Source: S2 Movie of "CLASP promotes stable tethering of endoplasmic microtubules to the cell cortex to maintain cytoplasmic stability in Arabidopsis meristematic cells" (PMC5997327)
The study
The authors image microtubules in root tip cells of Arabidopsis thaliana, in wild type and in the null mutant clasp-1, which lacks the microtubule-associated protein CLASP. In meristematic cells, endoplasmic microtubules (EMTs) run through the cytoplasm between the nucleus and the cell cortex; cortical microtubules line the cell membrane.

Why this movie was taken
Fixed, antibody-stained roots give only still views, so the authors filmed EMTs in living division/transition stage root cells. Left panel: wild type (labelled WT); right panel: clasp-1. Both express UBQ1::GFP-MBD, which marks microtubules (white on black). Confocal imaging; the matching figure shows cell mid-planes, and this movie probably does too. The caption gives one frame every 4 s for 200 s; no clock is printed and no scale is given. The small red arrowheads are the authors' marks; the caption does not explain them. The dark central area is not labelled.

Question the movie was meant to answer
How do EMTs behave over time in each genotype, in the cytoplasm and at the cell cortex?

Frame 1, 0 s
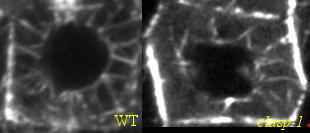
Plant cells have no centrosome, so microtubules start from dispersed γ-tubulin sites, including sites on the nuclear envelope and on existing cortical microtubules. In these root cells, EMTs bridge the nucleus and the cortex, and their dynamic ends grow, pause and shrink. From other work, CLASP promotes microtubule growth and rescue and helps attach microtubules to the cell cortex. The experiment asks how EMTs behave without it, both in the cytoplasm and on reaching the cortex.

Both cells appear to be in interphase, with no spindle or phragmoplast. The dark centre is probably the nucleus, which excludes GFP-MBD. In wild type, EMTs surround it like spokes, and many span the whole cytoplasm to the cortex. In clasp-1, EMTs are sparser and less evenly arranged: several reach toward one side wall, while others are short pieces near the nucleus. A bright focus with a short branch sits at the nuclear edge, possibly a bundle or a nucleation site. GFP-MBD is concentrated at the mutant cortex, suggesting that more of its polymer is cortical, although expression or focal plane could contribute. GFP-MBD can itself stabilise or bundle microtubules, and a single still cannot show growth direction or lifetime.

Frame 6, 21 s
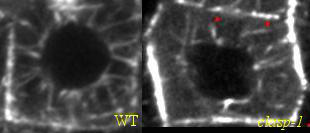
In clasp-1, EMTs are turning over within seconds, so losing CLASP does not stop them growing. Above the nucleus, an oblique EMT gives way to one that extends toward the side wall from 8 to 21 s, with an authors' arrowhead following its tip. At the nuclear edge facing that wall, two EMTs lengthen from a shared bright focus and by 21 s nearly reach the cortex. This supports a nucleation site on the nuclear envelope, though a bundle splaying apart could look similar.

Nearby, a curved EMT that met the cortex at 0 s loses that contact and dwindles to a fragment, while a short EMT beside the nucleus disappears. Depolymerisation after poor cortical capture would explain the first loss, but drift out of the focal plane is possible.

In wild type, most spokes persist with small rearrangements, and one EMT becomes clearer below the nucleus. Its array looks steadier, although one cell each cannot establish a difference in lifetime.

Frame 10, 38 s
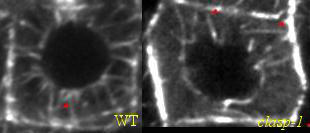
In clasp-1, EMTs grow far enough to reach the cortex, so CLASP is not strictly required for growth or arrival there. The marked EMT above the nucleus keeps extending and meets the side wall by 33-38 s. A second, starting at the nuclear edge, lengthens until its marked tip reaches the upper cortex. Whether either is held there is not yet visible.

Growth and loss occur side by side, as expected if each end switches independently. Of the two EMTs at the shared focus, one shortens to a stub by 29 s while its neighbour still spans to the cortex. That survivor's base fades near the focus by 38 s, which weakens the case for common nucleation; release or simple overlap would also fit. Nearby, a short EMT lengthens outward from the nuclear edge, and polymer becomes clearer along the nuclear surface, by growth or entry into focus.

In wild type, most spokes persist. An arrowhead below the nucleus advances slightly toward the cortex, probably tracking a growing EMT in a crowded array.

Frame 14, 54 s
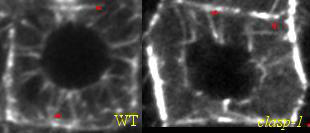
In clasp-1, reaching the cortex does not secure an EMT. The one that met the side wall stays there for several seconds, then its marked tip pulls back by 54 s, as expected from a switch to shortening after contact. The EMT at the upper cortex holds until about 50 s, and its marker then retreats slightly, too little yet to call shrinkage. Weak cortical attachment or poor rescue without CLASP could explain such withdrawal, though wild-type EMTs may do it too.

Growth continues nearby: the short EMT at the nuclear edge lengthens past the side-wall EMT toward the upper cortex. Polymer hugging the underside of the nucleus thins and breaks into pieces, leaving a bright stub toward the cortex. The shared focus also dims, so it looks more like a transient bundle or crossing than a lasting nucleation site.

In wild type, the marked EMT below the nucleus approaches the cortex by 54 s, while another above it extends sideways from 42 s. EMTs therefore grow in both genotypes.

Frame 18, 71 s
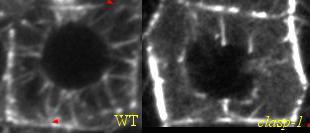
In clasp-1, both marked EMTs that had reached the cortex now depolymerise back toward the nucleus, with no visible rescue. The side-wall EMT took about 25 s or more to grow out but is lost within roughly 10 s, as expected when a tip loses its stabilising cap. The upper-cortex EMT withdraws more steadily, confirming the retreat suspected at 54 s, and leaves a small remnant near the nucleus by 71 s. Without CLASP, poor cortical retention or rescue could explain both.

Loss is selective: an EMT beside that remnant becomes prominent and spans almost to the upper cortex, by growth or entry into focus. The upright EMT at the nuclear edge loses its outer part but keeps its base. The old focus blurs into a diffuse patch, perhaps partly a focal change.

In wild type, the marked lower EMT reaches the cortex by about 58 s and appears to stay there to 71 s, while the upper marker continues outward, consistent with growth. That contact is still too brief to prove stronger capture.

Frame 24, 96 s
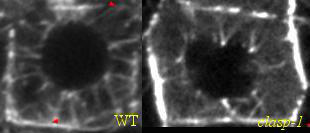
In clasp-1, EMTs regrow from the nuclear surface, so their loss there is not permanent. The upright EMT, reduced to a short base by 75 s, extends outward again from about 83 s, and a second short arm forms a V with it at the nuclear edge. The EMT beside it, on top of the nucleus, dims along its outer part, and by 96 s a second faint arm rises from its bright base. Shared bases suggest nucleation on the nuclear envelope; rescue of a remnant, a splaying bundle or polymer entering focus could also explain them.

Below the nucleus, the bright stub, probably a bundle, stays anchored at its nuclear end while its outer end swings sideways to meet an oblique strand joining the cortex. Motor sliding, cytoplasmic flow or bundling could move it. Toward the side wall, an unmarked EMT, now curved, has kept its outer end at or near the wall from about 25 to 80 s, so not every mutant contact is brief. It sharpens by 88 s, then dims.

In wild type, the marked lower EMT still runs from the nuclear edge to its marker at the cortex, about 35 s after arriving, longer than the marked clasp-1 contacts but not the unmarked one. Wild type loses EMTs too: the one that became clear below the nucleus by 21 s fades on its nuclear side from about 79 s.

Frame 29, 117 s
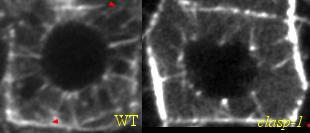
In clasp-1, EMTs lose one end while the other persists, and one grows inward from the cortex. The stub below the nucleus loses its outer part within about 8 s, leaving a compact focus at the nuclear edge, probably a minus-end anchorage or nucleation site, though a microtubule seen end-on could look the same. Nearby, the oblique strand extends from the lower cortex past a nucleus-linked EMT by 104-108 s, then shrinks back by 117 s. The EMT it crossed survives, so crossing did not bundle them.

The curved EMT draws its outer end slightly back from the side wall by about 100 s, then loses its nuclear-side portion, straightens and meets the wall again by 112 s. Rescue at the outer end, sliding or bending would explain this. At the opposite wall, a bridge to the nucleus sharpens, by growth or entry into focus. The two-armed array on top of the nucleus fades together with its base, weakening the case for a lasting nucleation site there, while the neighbouring focus at the nuclear edge stays bright and keeps its upright EMT.

In wild type, many spokes persist and the marked lower EMT still joins the nuclear edge to the cortex, nearly 60 s after arriving.

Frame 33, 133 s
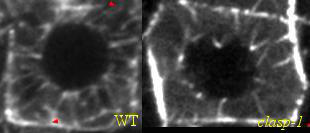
In clasp-1, the nuclear surface puts out several EMTs at once, so losing CLASP leaves the mutant able to rebuild its array. The compact focus below the nucleus dims to about half its brightness as a curved EMT appears from it, spanning to the lower cortex by 129-133 s. Regrowth from an anchored minus end would explain the EMT; a microtubule tilting from end-on into the focal plane would explain both changes. Facing the side wall, two short EMTs at the nuclear edge lengthen outward from about 121 s. The bright focus above them keeps its upright EMT and gains a second arm by 125-133 s, and a small V reappears on top of the nucleus, close to where the earlier one faded. Such repeated emergence strengthens the case for nucleation on the envelope.

Loss continues elsewhere: the bridge to the opposite wall breaks down by 125 s, leaving only a nub at the cortex that then fades, and the oblique strand's stub disappears. Short EMTs also project inward from the upper cortex, by growth or entry into focus.

In wild type, many spokes persist, those toward one lower corner sharpen, and the marked lower EMT still spans to the cortex, about 75 s after arriving.

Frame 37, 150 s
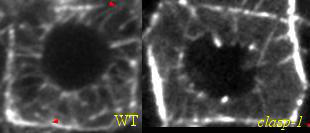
In clasp-1, EMTs retreat to bright foci on the nuclear surface, and the foci outlast them. The curved EMT below the nucleus holds its lower-cortex contact until about 142 s, then loses nearly its whole length by 146 s, leaving the compact focus it seemed to emerge from. This focus-EMT-focus sequence fits an anchored minus end with rapid depolymerisation. However, the focus regains full brightness as the EMT vanishes, which a microtubule tilting back to end-on would also produce. The two-armed focus likewise loses its upright arm by about 142 s, then its second arm by 150 s.

Growth continues beside it: an oblique EMT at the nuclear edge roughly doubles in length toward the upper cortex, so shortening is not cell-wide. The base of the V on top of the nucleus brightens into a thick stub. The lower cortex brightens where the lost EMT had touched, perhaps from unrelated cortical microtubules.

In wild type, the upper and side spokes largely persist, while several below the nucleus blur or rearrange. Among these, the marked lower EMT keeps its course to the cortex until about 142 s, then fades by 150 s. Its contact therefore lasts about 80 s before it depolymerises, swings aside or leaves focus; the parked marker no longer reports an EMT there.

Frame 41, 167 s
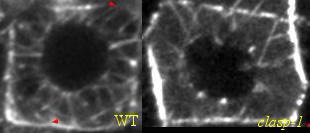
In clasp-1, EMTs still bridge nucleus and cortex without CLASP. The oblique EMT at the nuclear edge persists and spans to the upper corner. From its nuclear-side base, a short second arm lengthens toward the side wall while a cortical strand reaches inward, and by 162 s they form a bridge, which is patchy by 167 s. Two EMTs meeting or one entering focus would look alike; the shared base could be a nucleation site or a crossing.

The foci have different fates: the thick stub on top of the nucleus fades sharply between 154 and 162 s, so not all are lasting anchors. The focus that lost both arms stays bright without them, the lower focus persists without visibly regrowing an EMT, and a neighbour brightens. Oblique EMTs sharpen between the upper cortex and the nucleus, and a short one projects inward from the lower cortex, by growth or entry into focus.

In wild type, many spokes persist, and a side spoke and one below the nucleus sharpen. The marked EMT does not return to its old cortical contact; instead a strand from the same patch at the nuclear edge runs more sideways, either the same EMT after swinging or a new one.

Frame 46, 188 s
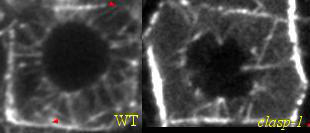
In clasp-1, the focus below the nucleus re-forms an array, which fits an anchored minus-end or nucleation site that outlasts its EMTs, although several microtubules tilting into focus could look similar. A short arm emerges by 171 s and reaches toward the lower cortex by 179 s. By 188 s two arms descend from the focus, and a third runs obliquely sideways. That third arm first shows as a detached piece in the cytoplasm, so it may instead have grown inward or come into focus. The neighbouring focus dims without building a comparable array.

The patchy bridge becomes a continuous EMT to the side wall by about 179 s. Its inner end extends past the oblique EMT over the nuclear edge, so their shared base now looks more like a crossing than a nucleation site. At the lower cortex, a second short EMT rises beside the first, which then loses its cortical end.

In wild type, many spokes persist, though a bright side spoke dims and splays. No EMT can be followed to the old contact of the marked one.

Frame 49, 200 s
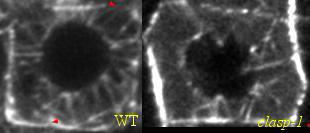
In clasp-1, the cell is still building EMTs from both ends of the cytoplasm as the movie closes. A cluster at the nuclear edge sends out an arm by 192 s that nears the side wall by 200 s, when its base thins. Release from a nucleation site or inner-end shortening would explain the thinning, though tilting out of focus is possible. One of the paired EMTs at the lower cortex lengthens inward to just short of that cluster, supporting growth from the cortex.

The oblique EMT fades toward the upper corner and breaks into patches while the side-wall EMT it crossed persists, so the two behave independently, as expected of a crossing. The focus below the nucleus dims, but its arms remain.

In wild type, many spokes persist, with those below the nucleus sharpening. Overall, EMTs grow, reach the cortex and are lost in both genotypes. The wild-type array changes more slowly, and its marked contact lasted about 80 s against under 20 s for the marked mutant EMTs. This fits weaker retention without CLASP, but an unmarked mutant EMT stayed at or near the wall for about 55 s and one cell each cannot establish it.

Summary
Root cells lack a centrosome, so EMTs arise from dispersed sites and their dynamic ends link nucleus and cortex. In wild type, EMTs surround the nucleus like spokes, and many spoke positions hold for over 100 s while others fade, swing or appear. One marked EMT reaches the lower cortex by about 58-62 s and keeps its course there until about 142 s, then is gone by 150 s. Its marker stays parked to the end.

In clasp-1, EMTs are sparser and the array is repeatedly rebuilt. Two marked EMTs grow to the cortex by 33-38 s, then withdraw between about 50 and 71 s without visible rescue, whereas an unmarked one stays at or near the side wall from about 25 to 80 s. New EMTs emerge near the nucleus at 83-96 s and 121-133 s. One below the nucleus spans to the lower cortex by 129-133 s, then collapses to a bright focus at 142-146 s; arms reappear there from 171 s. From about 160 s, other EMTs bridge to the side wall or project inward from the cortex. Without CLASP, growth and cortical arrival continue, but many contacts are brief.

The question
The movie answers this partly. In the cytoplasm, EMTs grow and are lost in both genotypes, but the wild-type array is steadier: near the nucleus, 9 of 15 initial spoke positions lasted at least 100 s, against 2 of 12 in clasp-1. These are positions, not proven single microtubules. At the cortex, the marked wild-type EMT stays for about 80 s (62, 96 and 133 s), although its marker hides the last stretch. Marked clasp-1 EMTs touch the cortex by 38 s but are withdrawing at 54-71 s, and another collapses at 142-146 s. The unmarked clasp-1 contact of about 55 s shows overlap. Weaker retention or rescue would fit, since clasp-1 leaf cortical microtubules are less firmly attached (PMC4715342) and plant CLASP acts as a rescue factor at cell edges (PMC9096829). One cell each, a single focal plane and selected EMTs cannot establish rates or prove the mechanism.

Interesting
1. The clasp-1 focus below the nucleus outlasts its EMTs (117, 150 s) and re-forms arms by 188 s. It may be a minus-end anchor or nucleation site; in Arabidopsis roots a γ-tubulin complex protein sits at minus ends of some perinuclear microtubules (PMC3842039). Confidence is low to moderate, because the focus dims when its EMT appears and recovers when it goes, as a microtubule tilting through focus would. Co-image γ-tubulin complexes and EB1, with fast z-stacks.

2. Some clasp-1 EMTs appear to grow inward from the cortex (104-108 s, and paired EMTs at 188-200 s). The cortex might therefore help rebuild the endoplasmic array. Confidence is moderate for inward extension but low for nucleation there. EB1 comet direction and cortical γ-tubulin would test it in both genotypes.

3. The clasp-1 nucleus looks angular and changes outline, with a notch beside bright polymer at 200 s, while the wild-type nucleus stays round (area filling 96-97% of its convex outline, against 82-91% in clasp-1). Uneven microtubule forces could deform it. Confidence is low, because overlying EMTs or focal plane could alter the dark outline. A nuclear-envelope marker imaged in 3D across many cells, with and without oryzalin, would test this.

